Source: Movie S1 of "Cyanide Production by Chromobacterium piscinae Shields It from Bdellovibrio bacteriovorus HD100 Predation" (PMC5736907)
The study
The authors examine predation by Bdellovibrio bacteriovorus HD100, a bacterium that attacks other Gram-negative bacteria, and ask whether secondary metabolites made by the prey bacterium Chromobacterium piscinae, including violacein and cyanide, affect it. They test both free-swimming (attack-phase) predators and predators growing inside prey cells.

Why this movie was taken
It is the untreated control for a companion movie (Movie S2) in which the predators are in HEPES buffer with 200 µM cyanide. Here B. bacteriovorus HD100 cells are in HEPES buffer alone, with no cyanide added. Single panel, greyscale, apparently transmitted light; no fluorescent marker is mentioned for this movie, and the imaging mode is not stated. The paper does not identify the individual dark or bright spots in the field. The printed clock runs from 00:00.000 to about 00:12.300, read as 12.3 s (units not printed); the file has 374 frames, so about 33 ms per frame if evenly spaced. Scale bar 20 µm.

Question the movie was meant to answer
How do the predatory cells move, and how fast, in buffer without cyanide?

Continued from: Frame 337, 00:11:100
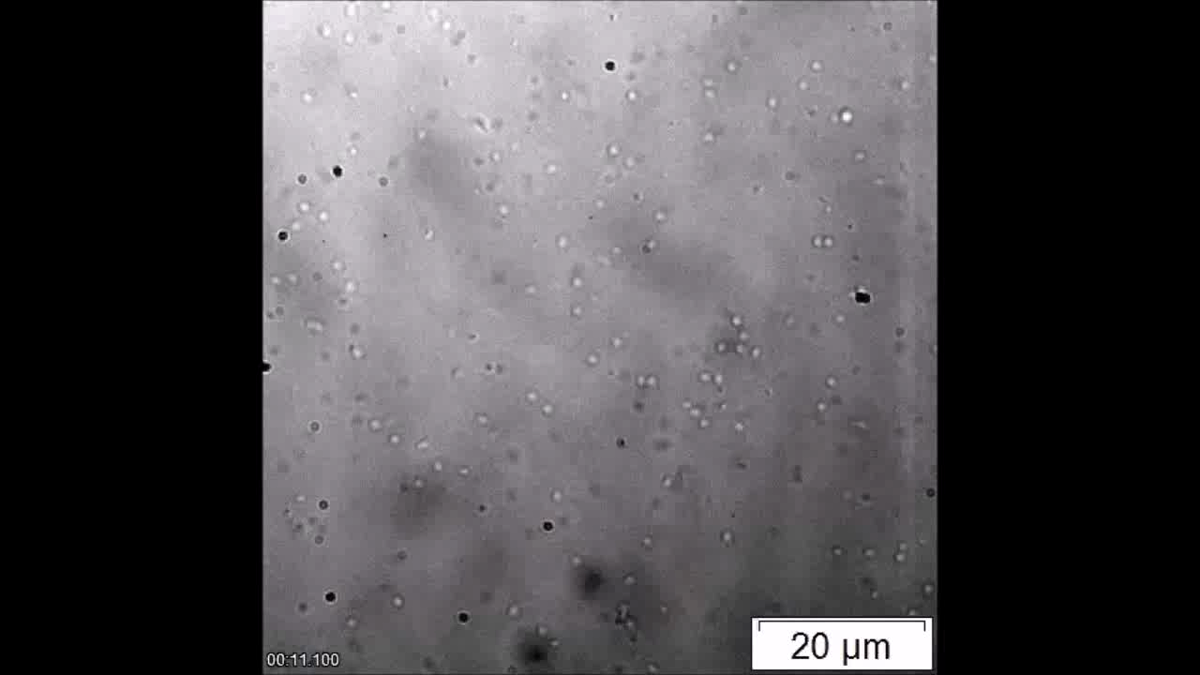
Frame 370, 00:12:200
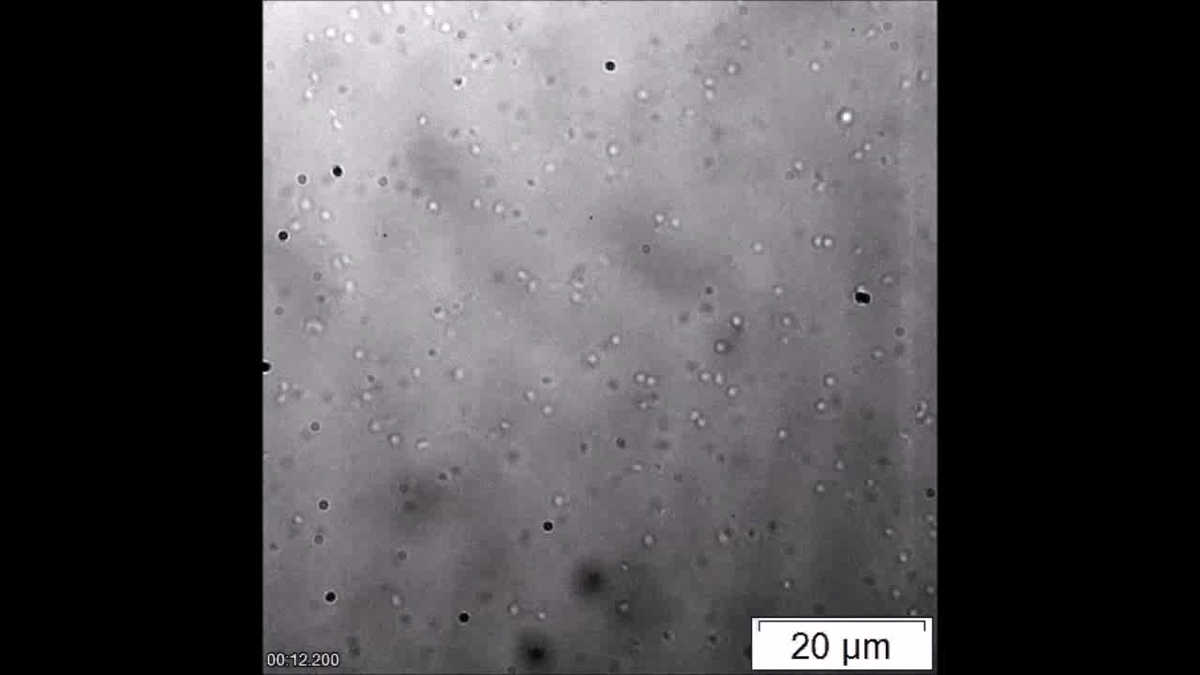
The predators are still exchanging places in buffer near the end of the clip, so flagellar motors probably still have enough proton motive force to work. Right of centre, the five-body gathering loses three members by about 11.3 s, and two held cells remain at the end. A held pair nearby gains a third body by 11.6 s, loses it by 11.8 s, and has another beneath it at 12.2 s. Such turnover fits passing swimmers and argues against lasting attachment.

Slow transport also continues. Below that area, a bright body moves steadily up and left by about 4 µm in 1.1 s (3.6 µm/s) and ends elongated, probably by turning side-on. Held neighbours barely move, as adhered cells should.

Swimmers followed step by step still move at about 21 µm/s in the focal plane, most between 15 and 26 µm/s, the same as in the first seconds. One travels left and slightly up for 0.6 s at about 24 µm/s, another mainly upward at about 22 µm/s. Propulsion has therefore not faded over 12 s without cyanide.

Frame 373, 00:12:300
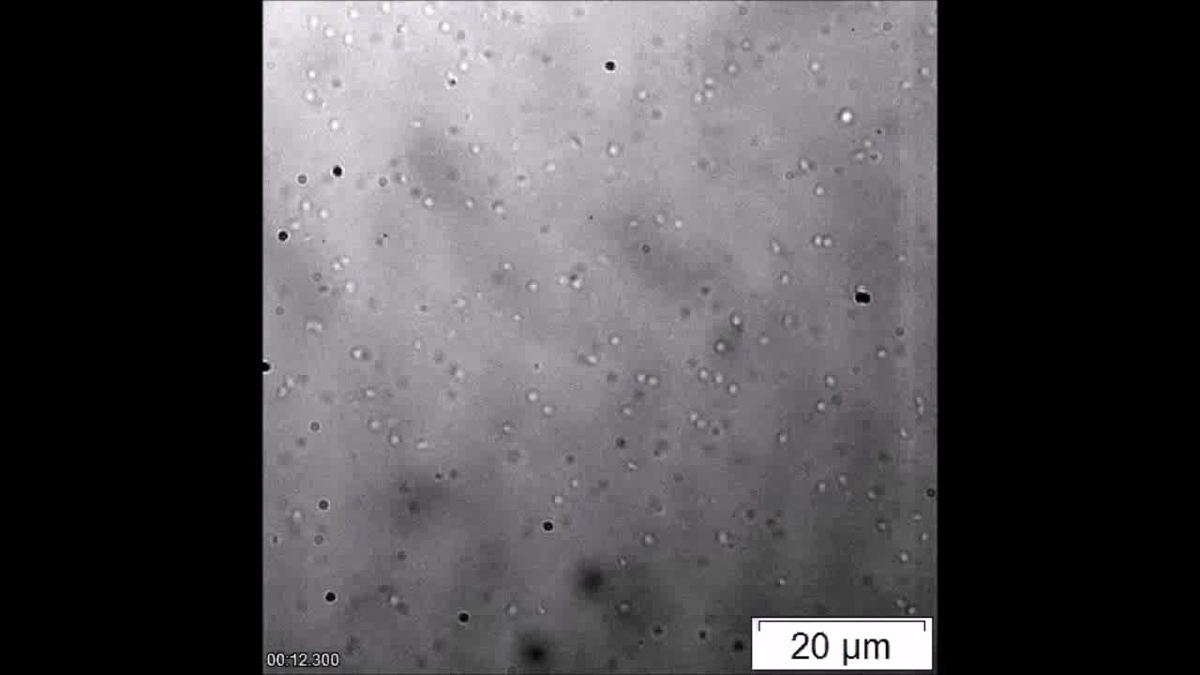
The predators are still producing thrust when the clip ends, so their respiration probably kept the proton motive force high enough for swimming over the full 12.3 s in buffer. Left of centre, one member of a close pair leaves its partner in two similar steps, about 1.1 and 1.0 µm, both up and left, or roughly 20 µm/s in the focal plane. Diffusion should give about 0.4 µm in 0.1 s. The heading matches the slow drift, so the cell's own swimming may account for only about 15 µm/s. Its partner holds still, again suggesting a brief encounter beside an adhered cell.

Just right of this pair, a dark body comes to overlap a held bright one, probably a swimmer passing at another depth; attachment is not shown.

This untreated baseline therefore combines fast swimmers, held cells and slow transport. It shows no general stop, but any effect of cyanide needs the companion movie, compared with adhesion and drift separated from swimming.

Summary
Attack-phase *B. bacteriovorus* swim by turning a polar flagellum with the proton motive force, known from other work to be sustained by respiration. In prey-free HEPES they probably burn internal reserves. Three behaviours overlap in this movie. Swimmers run in all directions from the first half-second to 12.3 s at a typical in-plane speed near 20 µm/s, on nearly straight paths that diffusion or a shared current cannot explain; the longest covers about 33 µm (5.6–6.75 s). A second group of more than 40 bright bodies holds its place from start to finish within about 0.2 µm, probably stuck to the glass; some may not be predators. A slow, somewhat uneven current carries loose bodies up and left at about 4–7 µm/s throughout. Cells also pass between groups: some settle for a few seconds and leave again. I saw no attachment that looks like predation, no invasion and no general stop. The darkest round bodies are optical dirt, present at the same places in Movie S2. Reserves, respiration and motor rotation are inferred, not seen.

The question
The movie answers this well for the visible plane. Following bodies through every 50 ms step gives about 550 paths faster than 10 µm/s lasting at least 0.25 s, with a median near 20 µm/s, the middle half at 15–24 µm/s, and the fastest near 35–39 µm/s. Removing the drift leaves the median at about 19 µm/s. Neither number nor speed falls over 12 s. These are not the mean of all cells: the 10 µm/s cut-off excludes slow swimmers, held cells are left out, and vertical motion is missed. A search for paths up to 200 µm/s found none clearly above chance, although such cells would be hard to see at this frame rate; other work has used 160 µm/s for this species [PMC6232129]. In Movie S2, with cyanide, the same tracking finds essentially no directed paths above 12 µm/s, only held bodies and slow drift. That fits loss of propulsion, but it is one clip per condition and does not show which step failed.

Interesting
1. Resting on the glass is reversible. About 20 bodies arrive, stay put for 1.3–5 s and leave within the clip (for example 3.1–6.6, 7.1–10.0 and 7.75–11.0 s), and one that held from the start leaves at about 8.9 s. Attack-phase cells are known to glide on surfaces to locate prey [PMC3983030], so brief resting may be surface sampling, or simply weak sticking. Confidence is high that holding begins and ends, low for its purpose. Test: full-rate tracking on coated glass with pilus and flagellar mutants.

2. A wavy, 3–5 µm body drifts across the field from 0 s to about 11 s and is sharpest near 9.45 s. It could be an unusually long predator left from incomplete division, or another bacterium. Confidence is high that it is elongated, low for its identity. Test: membrane and DNA stains, species-specific FISH, and plating for contaminants.

3. Two departures follow encounters with another body (about 6.55 and 8.7–8.9 s). Collisions may knock loosely held cells free, or the timing may be chance in a crowded field. Confidence is low. Test: compare departure rates with and without a recent visitor, at several cell densities.

